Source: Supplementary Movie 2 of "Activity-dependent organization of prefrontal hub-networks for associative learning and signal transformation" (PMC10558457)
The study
The authors image excitatory neurons in the dorso-medial prefrontal cortex (dmPFC) of awake, head-fixed male C57BL/6 mice on a running disk, over several days of tone-and-shock fear conditioning, to study how populations of neurons handle the association.

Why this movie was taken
It is an example of the raw imaging on day 3, during conditioning. A virus expresses the calcium sensor GCaMP6f (brighter when calcium rises) under the CaMKII promoter. A two-photon microscope views the cortex through an implanted glass microprism, about 150-200 µm below the midline surface. Single panel: grey is the baseline image; magenta is the baseline-subtracted GCaMP6f signal laid over it. Labels at upper left mark the tone (CS) and foot shock (US) when present; none shows in the first and last frames. In the protocol each tone trial is 30 s of pips at 1 Hz; in CS+ trials a 1 s shock ends with the tone. Imaging averaged about 9 frames per second across experiments; playback speed, elapsed time and scale are not given for this movie.

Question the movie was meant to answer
What do the GCaMP6f signals and the image itself look like during conditioning, with and without tone and shock?

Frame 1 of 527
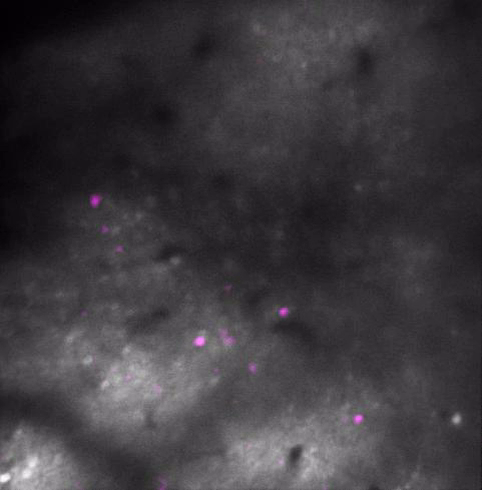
The dorso-medial prefrontal cortex of an awake mouse is at work here between stimuli, with a small minority of its excitatory neurons active. These pyramidal cells carry GCaMP6f. When a cell fires, calcium enters through voltage-gated channels and binds the sensor, which brightens quickly and fades over hundreds of milliseconds, so the signal is a slow, smoothed trace of spiking. Excitatory neurons here receive input from thalamus, amygdala and other cortex, and in other work prefrontal circuits help to set fear expression. Conditioning will ask which cells respond to the tone, to the shock, or to their pairing, and whether the tone comes to recruit a particular group.

No tone or shock is marked, yet four somata stand well above baseline and roughly a dozen others are weakly raised, scattered among quiet neighbours. This is sparse ongoing activity, perhaps tied to running, arousal or internal state, which one frame cannot separate. Some cells are bright in the baseline image without any added signal, probably through strong sensor expression or high resting calcium rather than a current burst. The diffuse glow is mostly labelled neuropil and out-of-focus cells; the dark bands and spots are probably blood vessels or their shadows, where activity would be hard to detect.

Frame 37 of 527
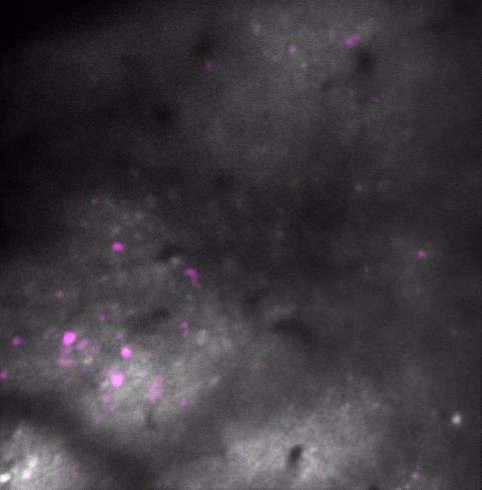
The active set has turned over: different pyramidal cells now carry the activity, still with no tone or shock marked. The four strongest somata of the first frame have faded at their own rates; one dropped within a few frames, while two others dimmed gradually. Others rose in their place, some briefly, while one stayed bright through much of the interval. GCaMP6f falls quickly after a burst, so the lasting signals probably reflect repeated spiking, though the unstated frame timing leaves this uncertain.

Activity is also less scattered now. Several neighbouring somata in one patch, with fainter signal between them, brightened together late in the interval. Shared input or local recurrent excitation could explain this, as could a change in running or arousal; the weak, elongated patches are probably dendrites or neuropil. Because the cells outside this patch did not rise together, a brain-wide arousal surge or a whole-field shift of the tissue is less likely. This is the variable background against which any tone or shock response must be judged.

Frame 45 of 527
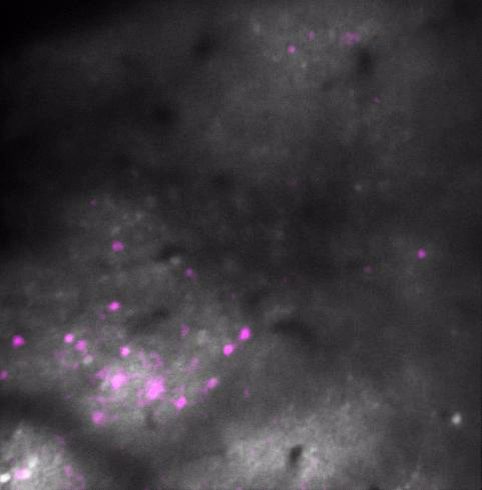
The local burst of activity is building: more pyramidal cells join the active patch while some early members wind down, still with no tone or shock marked. Recruitment is staggered. A soma at the patch's edge brightens first, its close neighbour follows a few frames later, and at least three more then rise around the margin. Meanwhile the soma that was among the strongest at the start dims. These separate onsets and decays, in cells that keep their positions, argue against tissue movement and suggest that each cell spikes on its own schedule within a shared rise in drive, probably from common input, recurrent excitation or both.

Signal between the somata also strengthens, probably from active dendrites and axons plus out-of-focus cells. One elongated patch I took for dendrite or neuropil has become a compact bright body, so it probably includes a soma. Elsewhere a few cells change, one rising and falling briefly, but most of the field stays quiet, so the burst remains largely local.

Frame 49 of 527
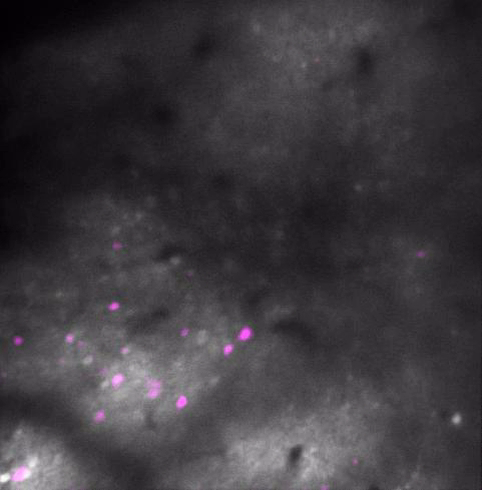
The burst is now winding down, still with no tone or shock marked. Signal between the somata fades strongly over these few frames, while several cell bodies stay bright, so the shared input or local firing that fed the patch has probably dropped. The smooth, progressive dimming fits calcium being cleared and leaving GCaMP6f after spiking slows. Thin processes can clear calcium faster than somata, but weak signal may also simply fall below the overlay's display limit first.

The cells do not stop together. Many patch members dim, and the weakly active cells elsewhere fade too, so the decline reaches beyond the patch. Yet the paired somata at its margin and another edge cell remain strong, and a cell in the neighbouring bright region brightens, probably through continued or renewed spiking. Such opposite changes make a uniform loss of signal or a focus shift less likely. As the surrounding glow fades, one large central source resolves into two lobes, perhaps adjacent neurons or a soma with its dendrite.

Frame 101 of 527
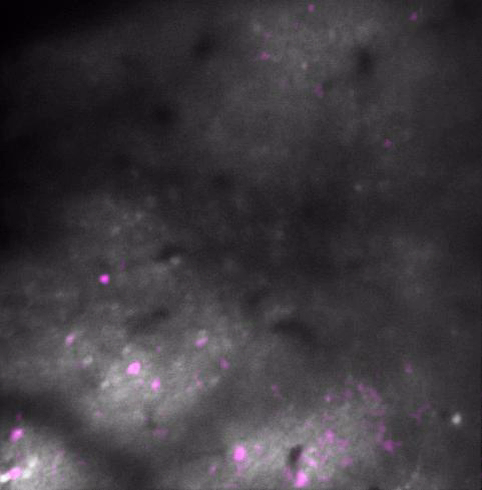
The burst has ended, and the cortex returns to short, rotating activity before a second region comes on, still with no tone or shock marked. Most patch neurons go quiet soon after the previous frame. The stronger of the paired margin somata outlasts its partner, then fades slowly, probably as its spiking declines. Several former members brighten again later, each on its own schedule, so their earlier silence was a pause in firing rather than loss of signal. Neurons elsewhere also take brief turns.

Late in the interval, fine, mottled signal appears abruptly around the dark, vessel-like spot beyond the original patch, alongside two bright somata. One of these had been active earlier and gone quiet. This probably reflects shared input exciting dendrites, axons and out-of-focus cells. Weak sources also appear in distant areas, so arousal or running could contribute. Slight tissue movement could mimic some of the mottling, since the fixed baseline would not reveal it.

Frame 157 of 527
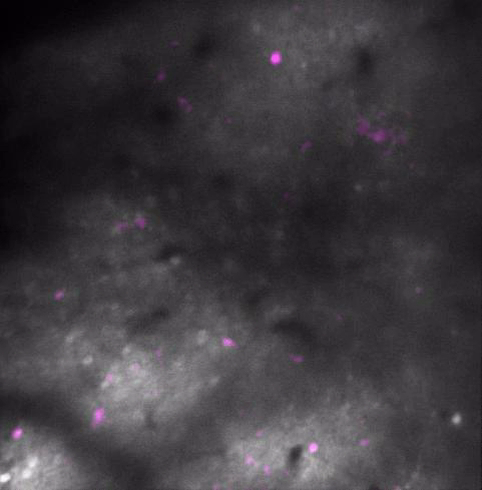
The cortex falls into a lull and then recovers with different neurons active, still with no tone or shock marked. The mottled signal around the vessel-like spot is gone within a few frames, so the second regional event was brief: probably a short volley of shared input, though a passing tissue movement would also fit. The soma beside it fades more slowly, as does the large one in the original patch, probably as spiking stops and calcium clears. For a time almost the whole field is quiet, perhaps because arousal or running dropped.

Recovery comes cell by cell. Near the spot, a different soma brightens, strengthens and begins to dim, while a distant neuron rises and stays bright to the end, probably through repeated spiking. Late on, several weak sources appear, including a diffuse cluster in the far region that may be neuropil or out-of-focus cells. A cell across the dark band, active earlier, returns, so its silence was reversible. With no stimulus marked, these changes probably reflect internal state or local circuit activity.

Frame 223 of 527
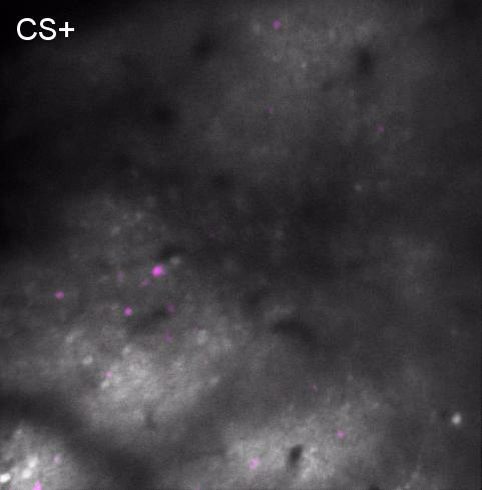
The tone has begun, about 30 frames before this view, and the cortex met it from another lull, with no field-wide volley. Beforehand, the active set winds down: a large soma in the brightly labelled region flares and goes quiet, and the distant neuron that had stayed bright fades. The diffuse far cluster briefly condenses into a compact body, so it probably includes a soma rather than neuropil alone. Just before CS+ appears, only about five cells remain raised.

After onset, a small group of pyramidal cells around the dark, vessel-like bands comes on in stagger. One flares within a few frames of onset, nearly fades, then rises again; another appears later, dips and returns as the brightest, while a weaker neighbour rises and fades. Tone input through auditory, thalamic or amygdala pathways could recruit them, but similar local groups formed without a tone, so one trial cannot show they are tone-responsive. Other cells only appear tone-linked. One was active before CS+ and outlasts its onset before fading; another, active earlier, was already returning in the frames before it; and a soma across the broad dark band flares around onset, but starts just ahead of the label. No shock is marked yet.

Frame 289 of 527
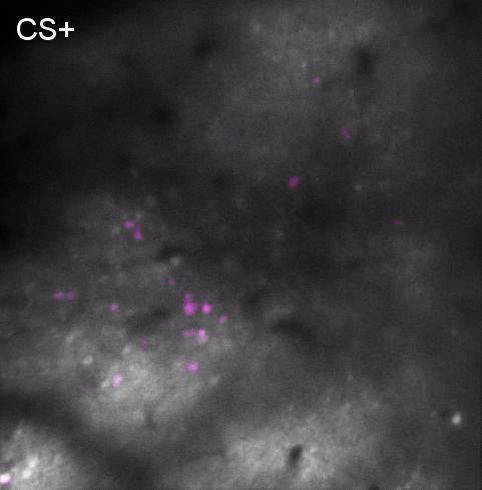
The tone continues with no shock marked, and cortical activity changes from a few persistent neurons to a fast, widely shared rise and then a local burst. The soma that was brightest soon after onset fades while a faint neighbour takes over. This neighbour and a second soma beside the dark band stay raised, weaken together as most of the field goes quiet, then brighten again. Renewed spiking under shared input could explain this, though they may be firing independently.

About 75 frames into the tone, the brightly labelled region, the tissue near the distant vessel-like spot and cells across the broad dark band then rise within about three frames of one another, with the far region just behind. Such breadth and speed suggest a common drive, such as arousal, running or shared long-range input. It soon subsides, and activity concentrates around the narrower dark band, where several somata light up amid mottled signal, probably from dendrites, axons and out-of-focus cells. Tissue movement or a change in vessel diameter could contribute along the band's edge. The mottling clears, leaving a different cluster of somata active beside it, while the persistent pair is faint or gone. A response locked to tone onset or to every pip should have come earlier or recurred, so this single broad rise points to internal state, ongoing dynamics or shock expectation.

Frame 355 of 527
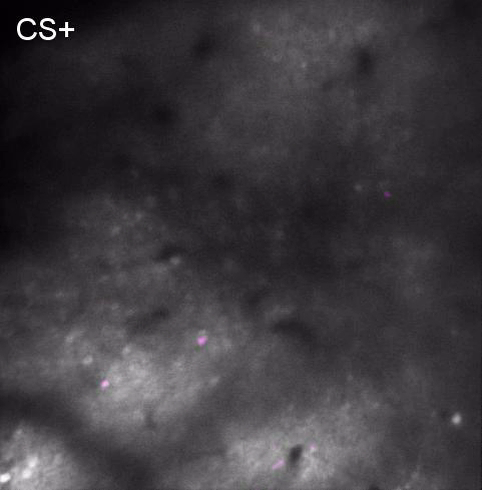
The activity that arose partway through the tone passes between local groups and then collapses into a lull, although the tone continues and no shock is marked. A soma in the dimmer region beyond the dark bands flares early, together with two neurons in the brightly labelled region, and mottled signal follows around the distant vessel-like spot. One of the two goes quiet while the other stays bright longer. As these decline, the dimmer region stays engaged: its leading soma weakens while merging patches, probably dendrites, neuropil or out-of-focus cells, grow around it and farther off. One soma near the dark band outlasts most of the cluster around it before fading, probably through repeated spiking.

Almost the whole field then goes quiet, so the continuing tone alone does not keep these cells visibly active. Recovery is sparse: one soma near the former cluster brightens strongly and begins to dim, while another neuron appears in the bright region. Rotating inputs, inhibition or changing arousal could explain this sequence. Similar bursts and lulls occurred before the tone, which weakens any tone-specific reading, and shock expectation remains untested.

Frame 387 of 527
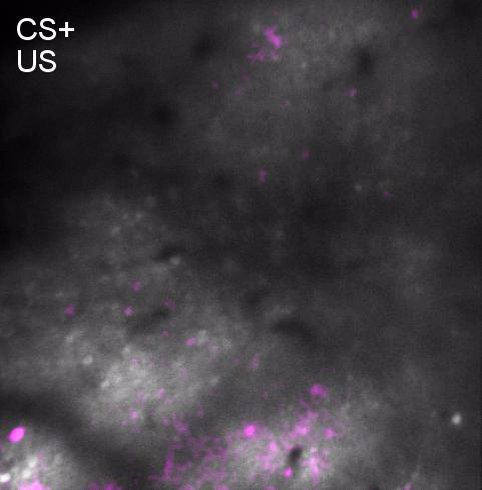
The foot shock comes at the end of the tone, and the quiet cortex switches abruptly to widespread activity, but the switch begins just before US is marked. Until then firing is sparse: near the former cluster one pyramidal cell fades as its close neighbour brightens, stays bright, then dims. About five frames before US, a few somata around the vessel-like spot start to rise, and mottled signal joins them; roughly a quarter of the eventual active area is already present in the last frame before US. With US, the signal spreads steeply around the spot, with a patch in the far region and many weak sources between.

The breadth and steep growth fit a strong shared drive, probably nociceptive input through thalamus and amygdala plus arousal systems; in other work, prefrontal dopamine axons respond to aversive stimuli (PMC11095940). The early start has other possible causes: frame averaging or a slightly late label could bring shock-driven signal forward, while a spontaneous volley or shock expectation would precede it genuinely. One strong soma across the broad dark band rises earlier still, so the shock did not start its activity. The recently active neighbour does not join. A startle or running could add both real activity and false mottling, although the authors report that the stimuli did not disturb image acquisition.

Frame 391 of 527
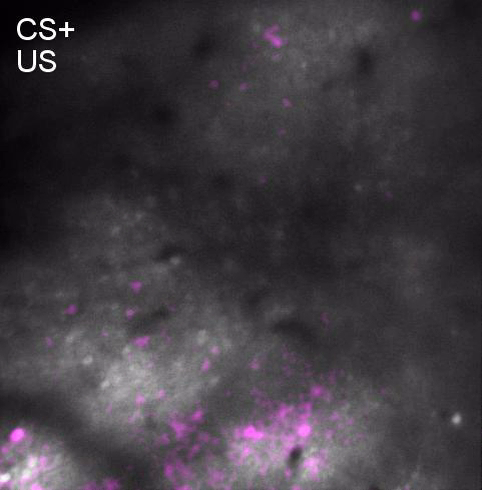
The shock-period activity is still building, and it is growing by recruiting local cells rather than by brightening every active neuron. Around the vessel-like spot, GCaMP6f signal strengthens frame by frame and spreads into adjoining tissue. One soma there climbs to rival the strongest, and the bright neighbouring source broadens, probably because an adjacent cell or dendrite joins. The growth during US fits calcium building up over repeated spikes, with sustained shock-driven input and perhaps recurrent excitation adding cells. Its gradual pace is weaker evidence, because cells throughout this movie take about five frames to reach half their peak, slower than the roughly 100 ms half-rise of most widely used GCaMPs after one spike (PMC10060165), so frame averaging may contribute.

Other pyramidal cells go their own way. Several in the brightly labelled region come on in stagger, and mottled signal grows across the dark band, while a soma beside the spot dims, a small source in the bright region disappears early and parts of the far patch weaken. Such mixed changes make a uniform brightness or focus change unlikely, and suggest that each cell's inputs and inhibition shape a shared drive. Local movement from a startle could still contribute to the mottling.

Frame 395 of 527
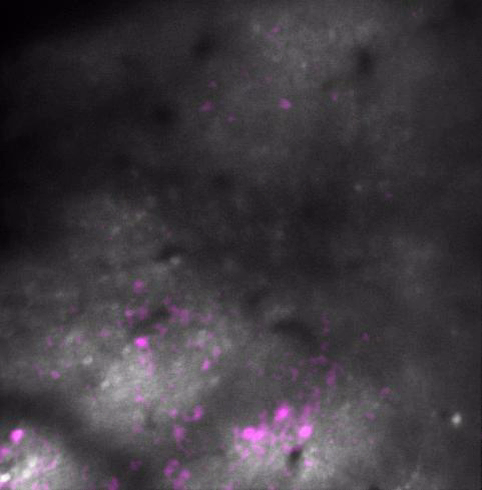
The shock and tone end together, but the cortical response outlasts them and moves to different cells. Around the vessel-like spot, the fine mottled signal thins to discrete bodies: one soma next to the strongest pair rises steadily to match them, while the one on the spot's other side fades. The diffuse input-related signal is probably falling as a smaller group keeps spiking, although slower calcium clearance in somata would add to this contrast.

In the brightly labelled region, one pyramidal cell climbs strongly from before offset, and mottling spreads around a nearby dark band as the labels vanish. Lingering GCaMP6f signal could explain cells that stay bright, but new rises need fresh calcium entry, probably from recurrent firing, arousal or running after the shock. Movement or vessel dilation could contribute to the mottling along the band.

The far patch fades while two neurons closer in brighten, so recruitment and decline overlap. The strong soma across the broad dark band barely changes.

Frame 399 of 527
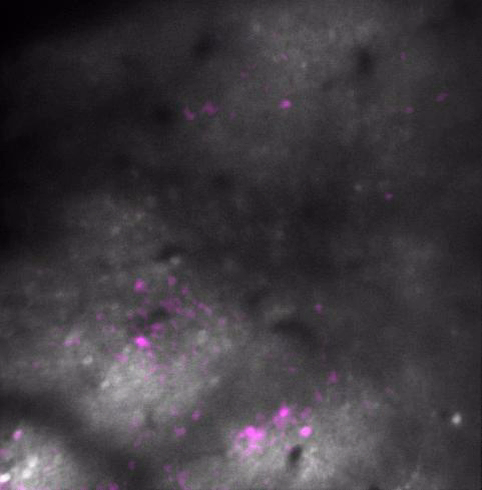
The shock-evoked activity is now decaying, and the cortex narrows it to a smaller set of cells that probably keep spiking. Around the vessel-like spot, signal between cells thins further while the three main bright sources shrink only slightly. The strong soma across the broad dark band, steady through shock offset, now dims progressively, as do the weaker cells between that band and the spot. Gradual loss over several frames fits calcium clearance after firing slows.

In the brightly labelled region, two neighbouring neurons fade together, yet the strongest soma there holds its level, so renewed or continued spiking probably sustains it. Mottling persists beside the nearby dark band but shifts along it, briefly forming a beaded line that could be a dendrite, an axon or a movement artefact at the vessel edge.

A few distant sources strengthen or newly appear as the main response wanes. They may reflect lingering arousal, running or ordinary ongoing activity; their late, weak onset makes a direct shock response uncertain.

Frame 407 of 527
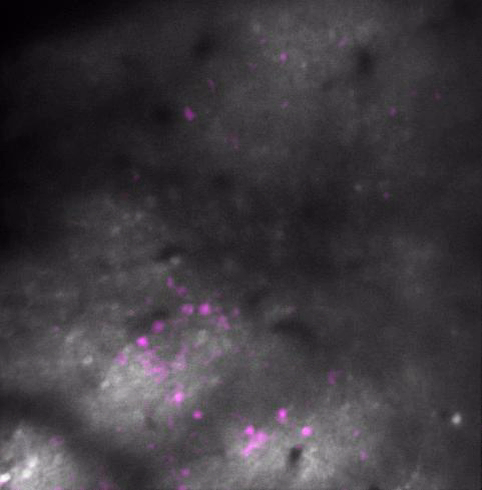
The post-shock activity is not simply decaying: as the group around the vessel-like spot winds down, a second wave recruits pyramidal cells in the brightly labelled region. Two adjacent somata along the edge of its dark band brighten steadily from faint signal, and another at the region's far margin appears late and climbs fast. Rises this long after the labels vanished need fresh calcium entry, so these cells are probably driven by recurrent firing, or by arousal or running that outlasts the shock.

Signal also spreads through the tissue between them, probably in dendrites, axons and out-of-focus cells. Along the band, part of the earlier mottling gives way to compact, lasting bodies, which favours real spiking over movement there. The region's strongest soma holds, then dims slightly, while a neighbour across the band goes quiet.

Near the spot, the merged sources shrink into separate bodies and the surrounding glow clears. The strong soma across the broad dark band is now silent. In the far region, one neuron fades as two others strengthen.

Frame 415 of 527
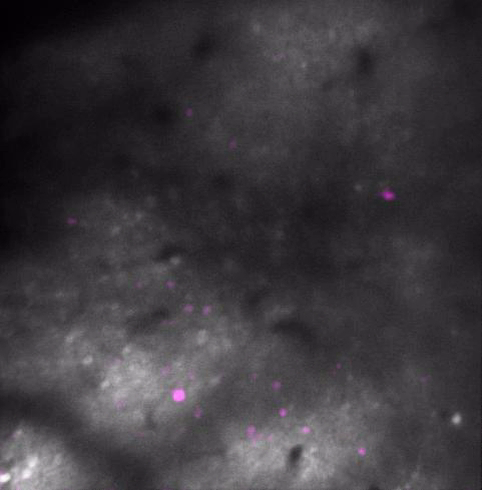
The second wave collapses almost as quickly as it formed, and post-shock activity narrows to a few pyramidal cells with their own firing. In the brightly labelled region, signal between cells fades first, and the region's earlier strongest soma drops away within a few frames. The pair along the dark band lasts longer, then dims together. The shared drive has probably fallen, leaving each soma to clear calcium after its last spikes.

The neuron at the region's far margin does the opposite: its GCaMP6f signal climbs steadily until it outshines every other cell. Its rise began as the wave spread, but continues while its neighbours go quiet, so it is probably firing repeatedly through strong private input or high excitability. Far from both groups, another neuron brightens and stays raised, perhaps through ordinary ongoing activity.

Around the vessel-like spot, the merged sources shrink to weak remnants, although a small cell on its other side strengthens slightly. These opposing changes argue against a uniform focus shift.

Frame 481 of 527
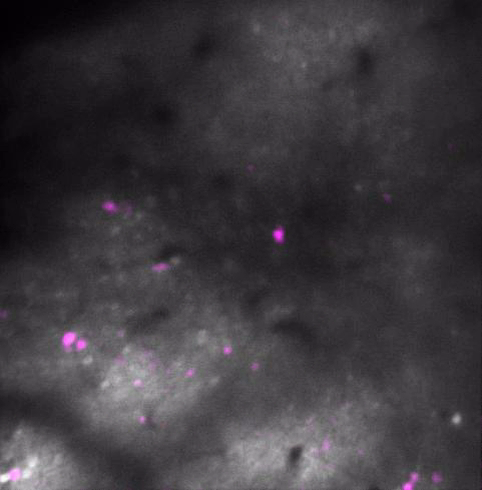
The shock response has given way to sparse, rotating activity like that before the tone, with no stimulus marked. The neuron that had just outshone every other cell weakens to about a third of its signal within some ten frames, recovers almost fully a few frames later, then declines over the next fifteen and falls silent. Its firing probably paused and resumed rather than simply running down. The vessel-like spot's remaining cells also fade. The distant neuron that stayed raised dims far more slowly, so it probably keeps spiking at a declining rate.

Other pyramidal cells take over singly or in small sets. Three around the brightly labelled region come on together; two soon weaken, while the third climbs, broadens as if an adjacent cell or dendrite joined it, then fades. Next a neuron in the dim central region switches on strongly and lasts. Finally two touching somata at the region's edge light up together, as does a small group beyond the spot, perhaps through shared local input. With no broad volley, ongoing circuit dynamics or running explain these turns better than a lingering shock response, although lasting arousal remains possible.

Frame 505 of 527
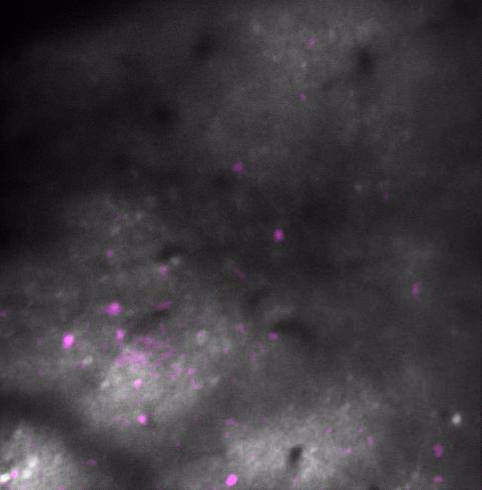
The cortex runs through another cycle without any marked stimulus: a small local group fires, most of it goes quiet, then a new volley begins. At the edge of the brightly labelled region, two more somata join the touching pair in sequence, but all except one cell of the pair soon fade. That cell stays bright, probably through repeated spiking. The dim-central neuron loses about half its signal within several frames and then holds steady, as expected if its firing drops to a lower sustained rate. The group beyond the vessel-like spot also fades, and a few single neurons take over, one near the spot lasting to the end.

Then, within a few frames, mottled signal fills the brightly labelled region as two compact somata brighten beside its dark band, with weak sources appearing far away. Shared input probably drives dendrites, axons and somata together, perhaps with a change in running or arousal. Tissue movement could add mottling along the band, but explains the compact bodies less well. A volley this long after the shock shows that regional bursts need no immediate stimulus.

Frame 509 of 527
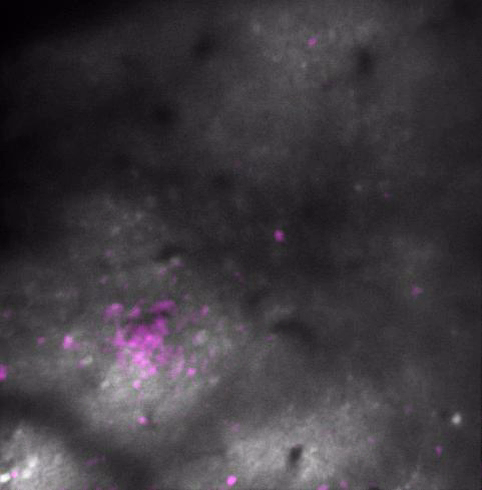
The new volley has just reached its height, and it stays within one local patch of cortex while most other active cells lose drive. In the brightly labelled region, GCaMP6f signal strengthens frame by frame on both sides of the dark band until about a frame before this view, and what began as faint mottling thickens into dense, grainy clusters. This steady climb fits calcium accumulating over repeated spikes in dendrites, axons and packed somata under shared input, perhaps amplified by recurrent excitation. Signal at the band's edges could partly come from vessel narrowing or tissue shift, although the gain extends well into the surrounding tissue.

Membership is turning over too. One of the somata that led beside the band is already fading, as are the brightest cell at the region's edge and another below the cluster, while a neuron at the far margin, silent until now, switches on. Weak distant sources mostly dim, and the single cell near the vessel-like spot holds nearly steady, so a field-wide arousal surge is a less likely driver than local input.

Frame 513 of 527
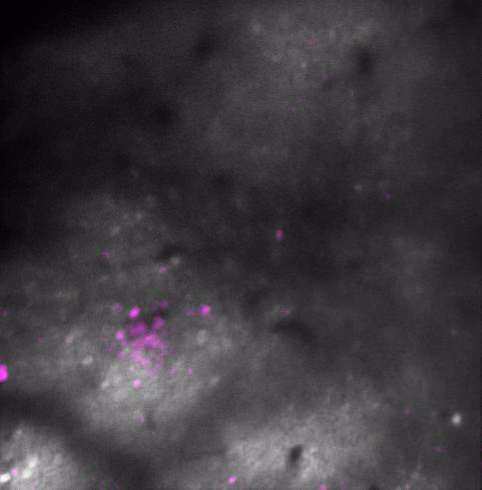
The volley is now collapsing, leaving a few pyramidal cells that probably keep spiking as the shared drive falls, still with no tone or shock marked. The dense mottling in the brightly labelled region holds for about a frame, then fades over the next few, mostly from its edges inward. Clearance of calcium from dendrites and axons would do this, with the weakest signal dropping below the display limit first.

Some somata do the opposite. One beside the dark band and another at the patch's outer edge brighten steadily, and the far-margin neuron strengthens until it is the brightest cell in the field. These rises need fresh calcium entry, so each cell probably has its own input or excitability, or is released from inhibition. They also argue against a uniform focus change, although a small tissue shift could explain some loss of signal along the band.

The region's former brightest edge cell and the one below the cluster nearly vanish, most distant sources fade, and the dim-central neuron, steady until the volley's height, starts to decline again.

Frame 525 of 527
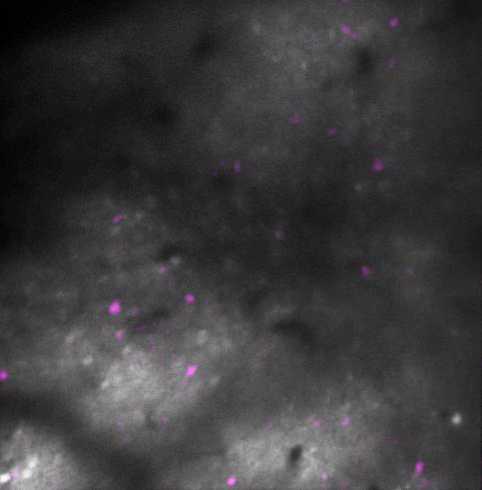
The regional volley is over, and the cortex is back to sparse, dispersed firing with no tone or shock marked, much as the movie began. In the brightly labelled region, GCaMP6f signal between the somata clears over several frames, as expected once shared input stops. The soma beside the dark band fades, and a neighbour at the patch's edge strengthens briefly before dimming. The far-margin neuron declines gradually, and the dim-central one drops out of view.

Two former members of the volley now fire again on their own. One of the somata that led it beside the dark band had sunk to a weak trace, then climbs steadily to become the brightest cell; another, across the region, had joined the volley, faded with it, and rises late and quickly. Both need fresh calcium entry, so the volley's collapse neither silenced the local circuit nor exhausted these cells.

Weak sources also appear one after another across the far region, one elongated and probably dendritic. Their staggered onsets suggest ongoing network activity, perhaps helped by a modest shift in arousal or running, rather than a single synchronous drive. The cell near the vessel-like spot stays raised throughout.

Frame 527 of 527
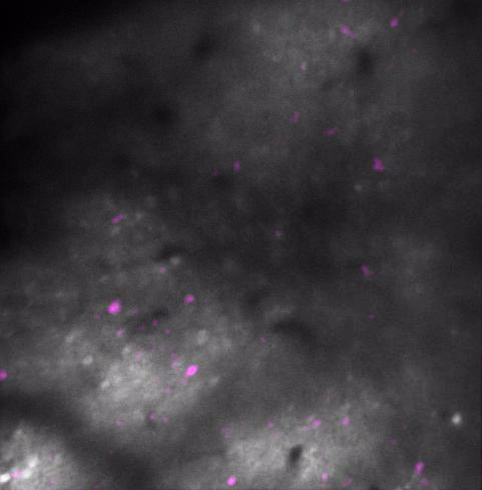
The cortex ends the movie in the same sparse, ongoing activity, although weak signal starts to reappear over these last frames with no tone or shock marked. In the brightly labelled region, small faint sources come up along the dark band and in the tissue below it, strengthening step by step. A few more appear near the vessel-like spot and in the far region. This may be the first weak shared input of another volley reaching dendrites, axons or out-of-focus cells. A slight tissue shift could also produce such faint signal, especially at vessel edges, and the movie stops too soon to decide.

The two strongest somata, both former volley members, brighten a little further, so they are probably still spiking. The cell near the vessel-like spot holds, while the far-margin neuron and a few others dim slightly. The mixed directions fit separate firing schedules, and the return of activity unprompted shows again why tone and shock responses must be judged over repeated trials.

